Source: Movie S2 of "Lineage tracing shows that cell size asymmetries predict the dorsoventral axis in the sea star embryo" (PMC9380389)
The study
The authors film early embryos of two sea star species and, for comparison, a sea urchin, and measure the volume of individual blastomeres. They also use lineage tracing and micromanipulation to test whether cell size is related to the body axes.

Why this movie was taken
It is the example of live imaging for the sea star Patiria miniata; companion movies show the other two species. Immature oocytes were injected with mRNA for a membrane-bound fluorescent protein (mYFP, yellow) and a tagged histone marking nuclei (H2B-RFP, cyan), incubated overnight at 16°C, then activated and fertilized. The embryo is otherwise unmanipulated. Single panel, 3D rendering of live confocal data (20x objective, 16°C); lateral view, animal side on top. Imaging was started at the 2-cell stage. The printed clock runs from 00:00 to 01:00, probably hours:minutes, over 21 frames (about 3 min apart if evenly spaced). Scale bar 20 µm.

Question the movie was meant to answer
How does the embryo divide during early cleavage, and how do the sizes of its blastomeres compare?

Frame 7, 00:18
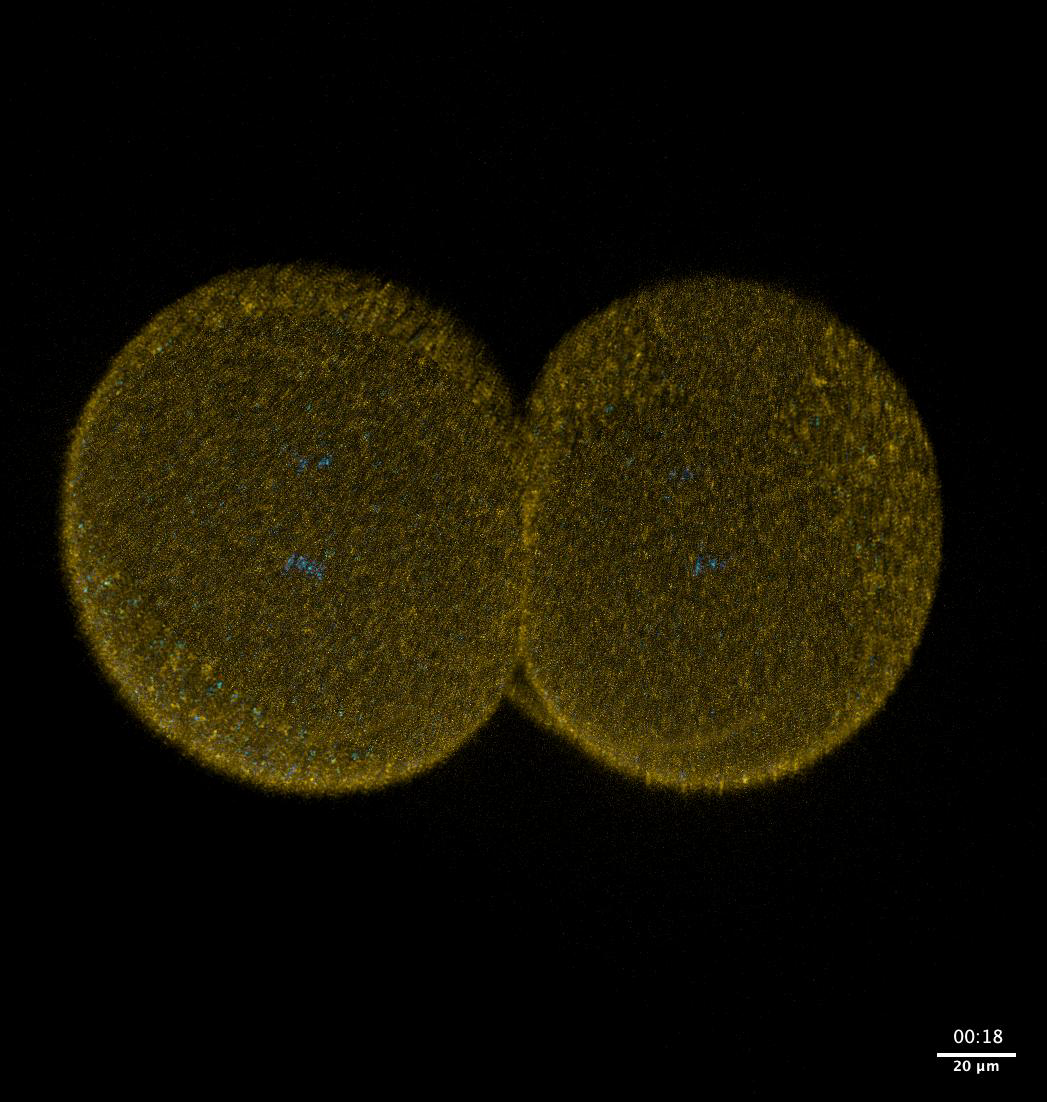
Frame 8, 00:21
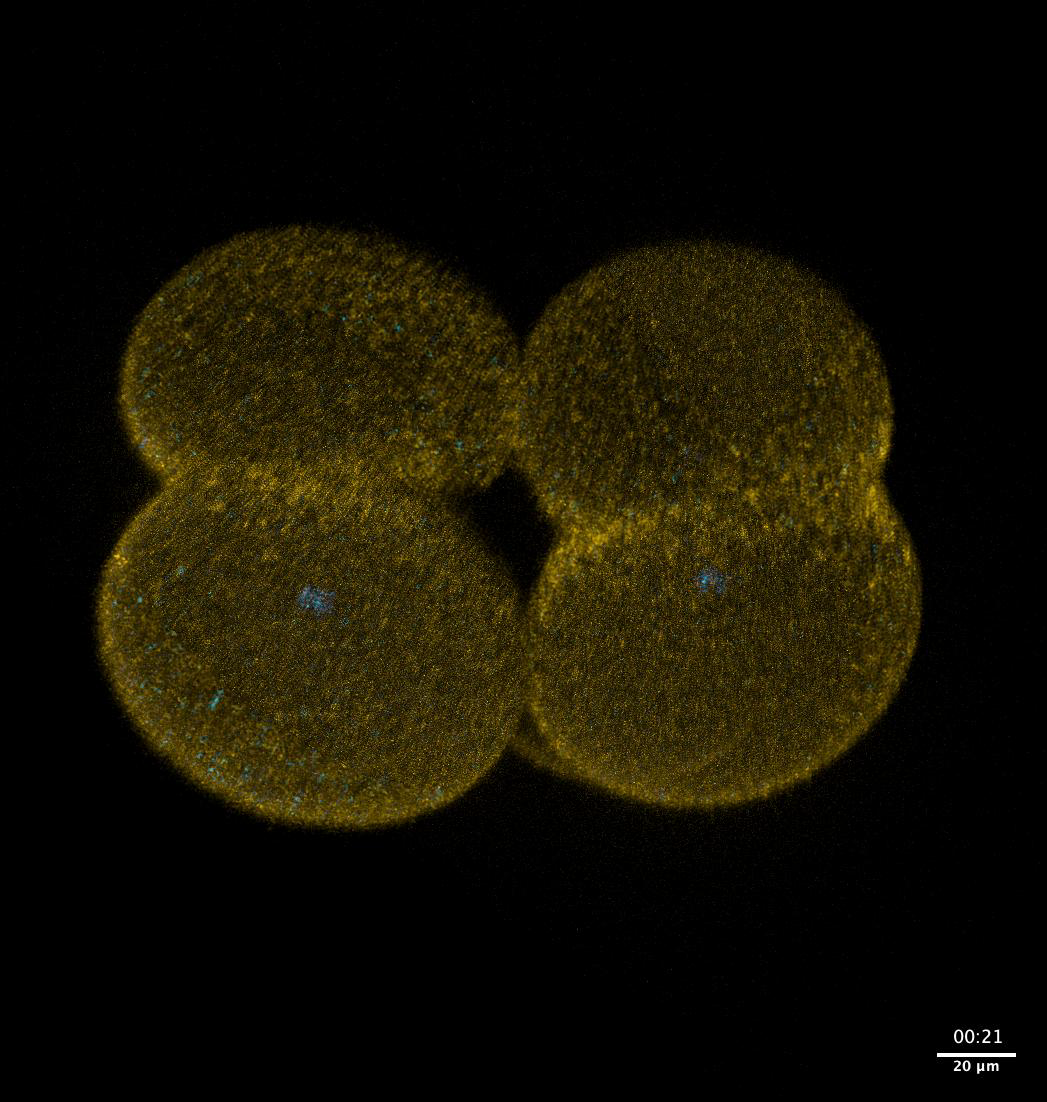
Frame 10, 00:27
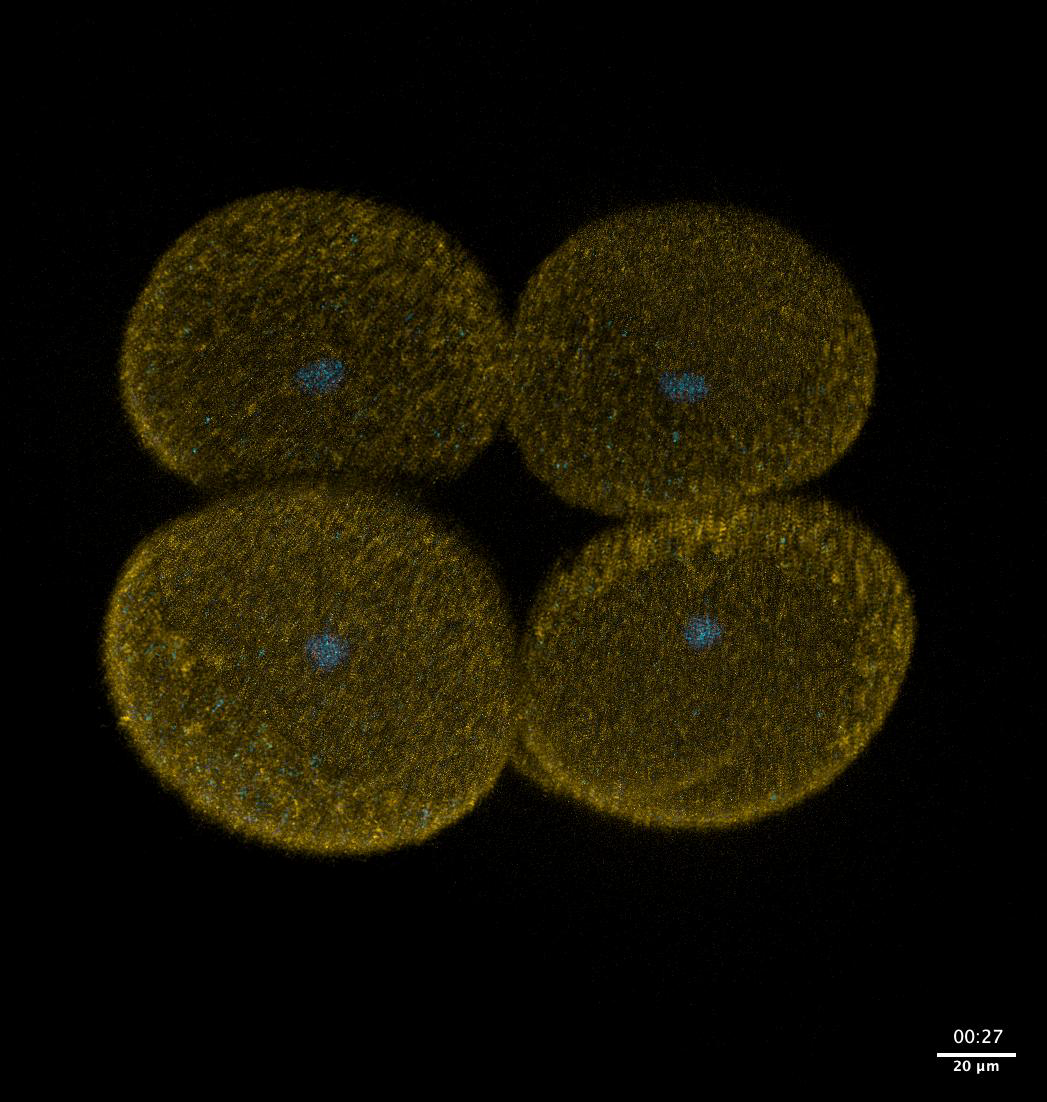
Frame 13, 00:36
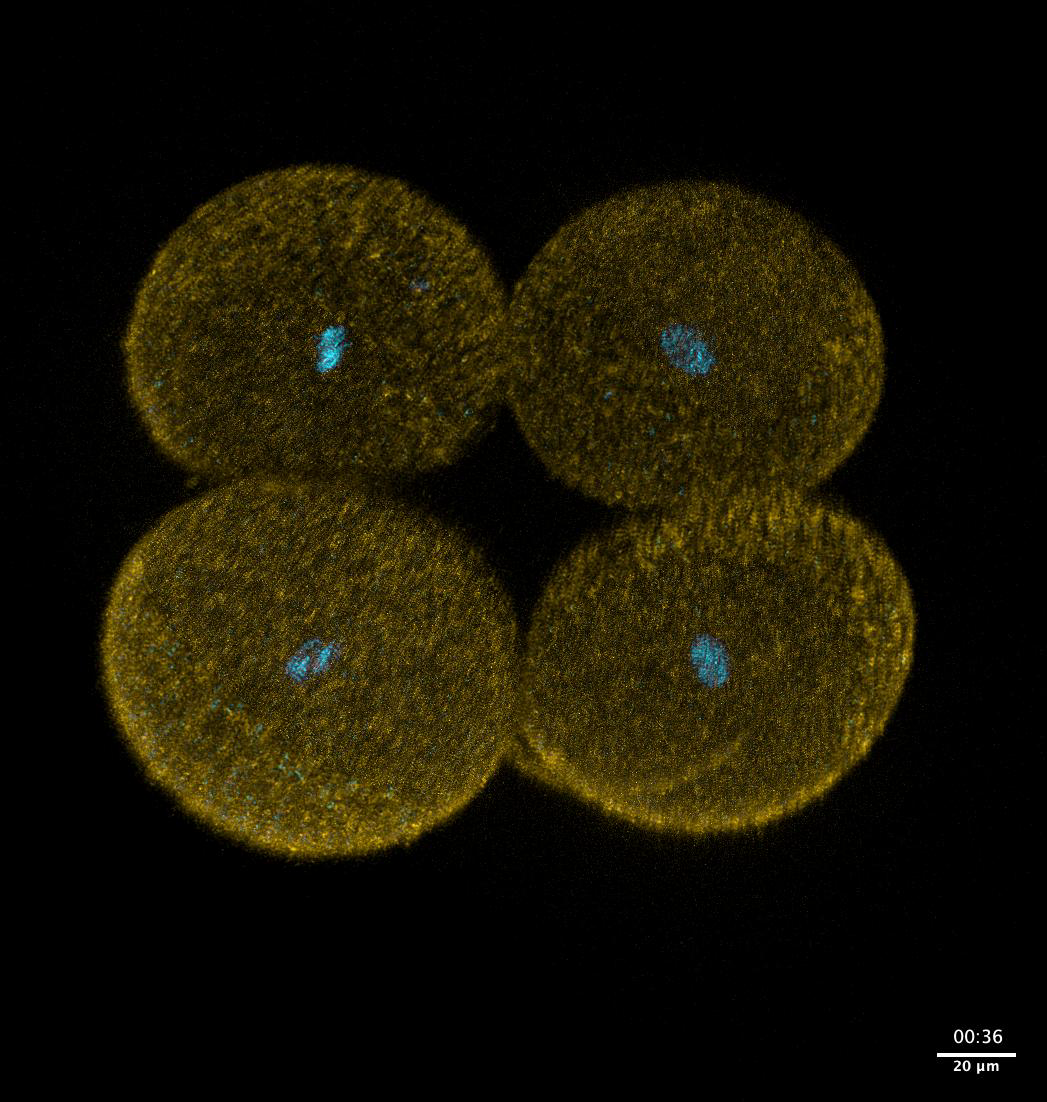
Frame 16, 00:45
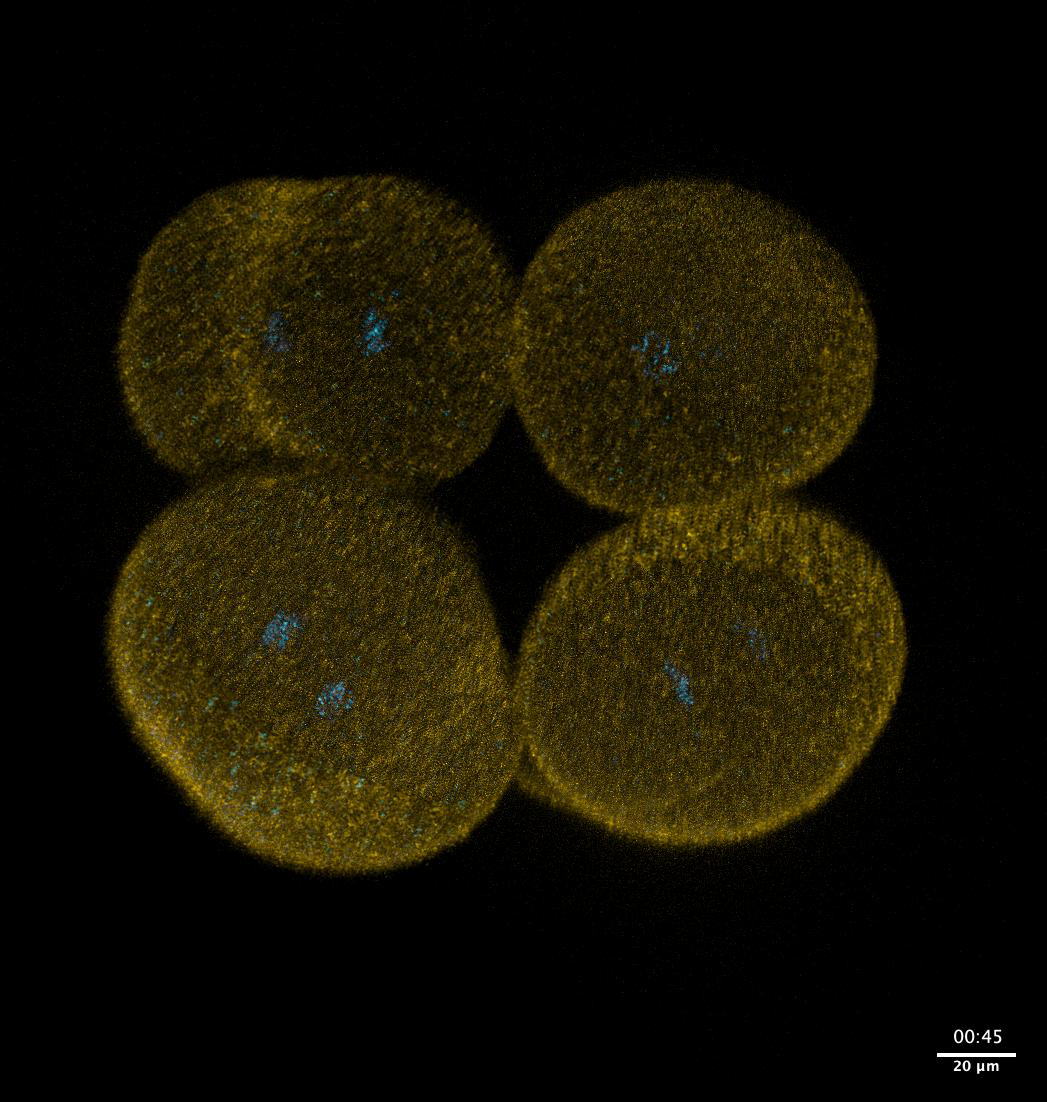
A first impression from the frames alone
The first filmed division may be modestly unequal in both cells, with the larger daughter on the same side. Frames: both lower daughters have larger outlines than their upper sisters. The earlier measurement at 00:33 was about 30% on the left and 10% on the right. The difference has the same direction in both pairs and persists after the cells round up. The spindle midpoints at 00:18 were already slightly above mid-cell. Inference: if the stated animal-up view holds, a small shared animalward spindle offset would give larger vegetal cells. This would be a subtle asymmetry without micromeres and bears directly on the volume question. Tilt and truncated depth could mimic it.

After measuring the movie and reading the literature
Sea star third cleavage leaves larger vegetal cells
In one sea star embryo, both visible cells divided into a smaller upper (animal) and a somewhat larger lower (vegetal) daughter, a difference the source paper's own volume plot already shows as an overlapping tendency.

What cannot be shown comes first: the file is a projection, so true volumes are not measurable; only two dividing cells are visible; and spindle position was never perturbed.

The first reader saw that both lower daughters look larger than their upper sisters. That holds in 2 of 2 visible pairs. Once round, the lower outline is about 1.25 times the upper on the left and 1.09-1.12 times on the right, over frames 12-15 and four thresholds (independent run).

The stage needs correcting. Fig. 1A prints this same embryo as its 4-, 8- and 16-cell example, so the starting cells are two of four, and the filmed division is the third cleavage. In sea stars this separates animal from vegetal halves. With animal up, the larger daughters are vegetal.

The reader proposed a shared animalward spindle offset. Chromatin does lie above mid-cell in 2 of 2 cells and 7 of 7 frames: 4.4-8.5% of cell height in frames 1-6, and 3.2-3.7% at anaphase. A sphere cut slightly off centre by that much would give volume ratios of roughly 1.23-1.32; area^1.5 suggests 1.40 and 1.17. The causal step is untested, and some measurements go against it. The two cells have nearly equal offsets but unequal ratios. In P. regularis, where lower daughters are smaller (rough ellipses), chromatin at metaphase is about at mid-cell on one side and 1-2% below on the other, by eye.

The sea urchin movie is the useful control. Two of two pairs give lower/upper areas of 0.69-0.77 with chromatin 3.0-5.6% below mid-cell, so the method does not favour lower cells. Tilt may still alter the exact ratios, but the published mesh of this embryo shows smaller animal cells, and front vegetal cells remain larger at 01:00 (1.51 and 1.15).

The size result is largely the paper's own. In Fig. 1B, at 8 cells, most vegetal volumes lie above most animal ones, by eye. The overlap is wide: several of the largest cells are animal and the second-smallest is vegetal. The text states the tendency at 16 cells and its reversal in P. regularis. Sister ratios and a sea star offset were not found in the passages read, and searches found no other paper reporting them; the cited P. pectinifera study was unavailable. The offset is a lead from one embryo. The authors' eight segmented P. miniata embryos could test it.

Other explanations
1. Tilt, rendering or truncated depth as main cause of the outline difference (about 15%; more likely as contributor to exact ratios). For: lower cells are brighter, the left one overlaps its sister, and the view looks oblique. Against: the published mesh, the difference at 16 cells and the chromatin offset before division, although tilt could also affect a projected offset.
2. Chance inequality in one embryo of a nearly equal cleavage (about 15%, overlapping with 1). For: in Fig. 1B animal and vegetal volumes overlap widely at 8 cells; several of the largest cells are animal and the second-smallest is vegetal. Against: most vegetal points lie above most animal points, and the text reports mostly animal small cells at 16 cells.
3. A true second cleavage from the 2-cell stage (under 3%). Fig. 1A labels it 4 cells, and first and second cleavages run along the animal-vegetal axis.

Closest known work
PMC9380389 (source, opened) is the nearest: same species and same embryo, with smaller animal and larger vegetal cells. Left as new: per-division sister ratios for two cells and an animalward chromatin offset, a lead only.
PMC9521734 (passages opened): methods paper with P. miniata live imaging and segmentation; no cell-size or spindle result in the passages found.
PMC6706577 and PMC11666239 (listed in a check, not opened): AGS in sea urchin micromere formation; different cleavage and direction.
The source's ref. 15 on P. pectinifera, cited for smaller animal cells, was not available and not read.

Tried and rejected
Rejected: the 2-cell-to-4-cell reading (Fig. 1A), and a downward bias of the segmentation (sea urchin reversed). Discarded as failed: frame 8 seeded watershed, sea urchin frames 34-35, the right-cell frame 7 offset in a check (one blob missed; repeated). P. regularis ellipses fit the lower cells poorly, so only the sign is used. Automatic chromatin detection in P. regularis failed, finding mainly the time stamp and scale bar; its offset is an eye reading. Fig. 1B was read by eye, not digitised. The idea that offset size sets the size ratio was not upheld: equal offsets, unequal ratios.

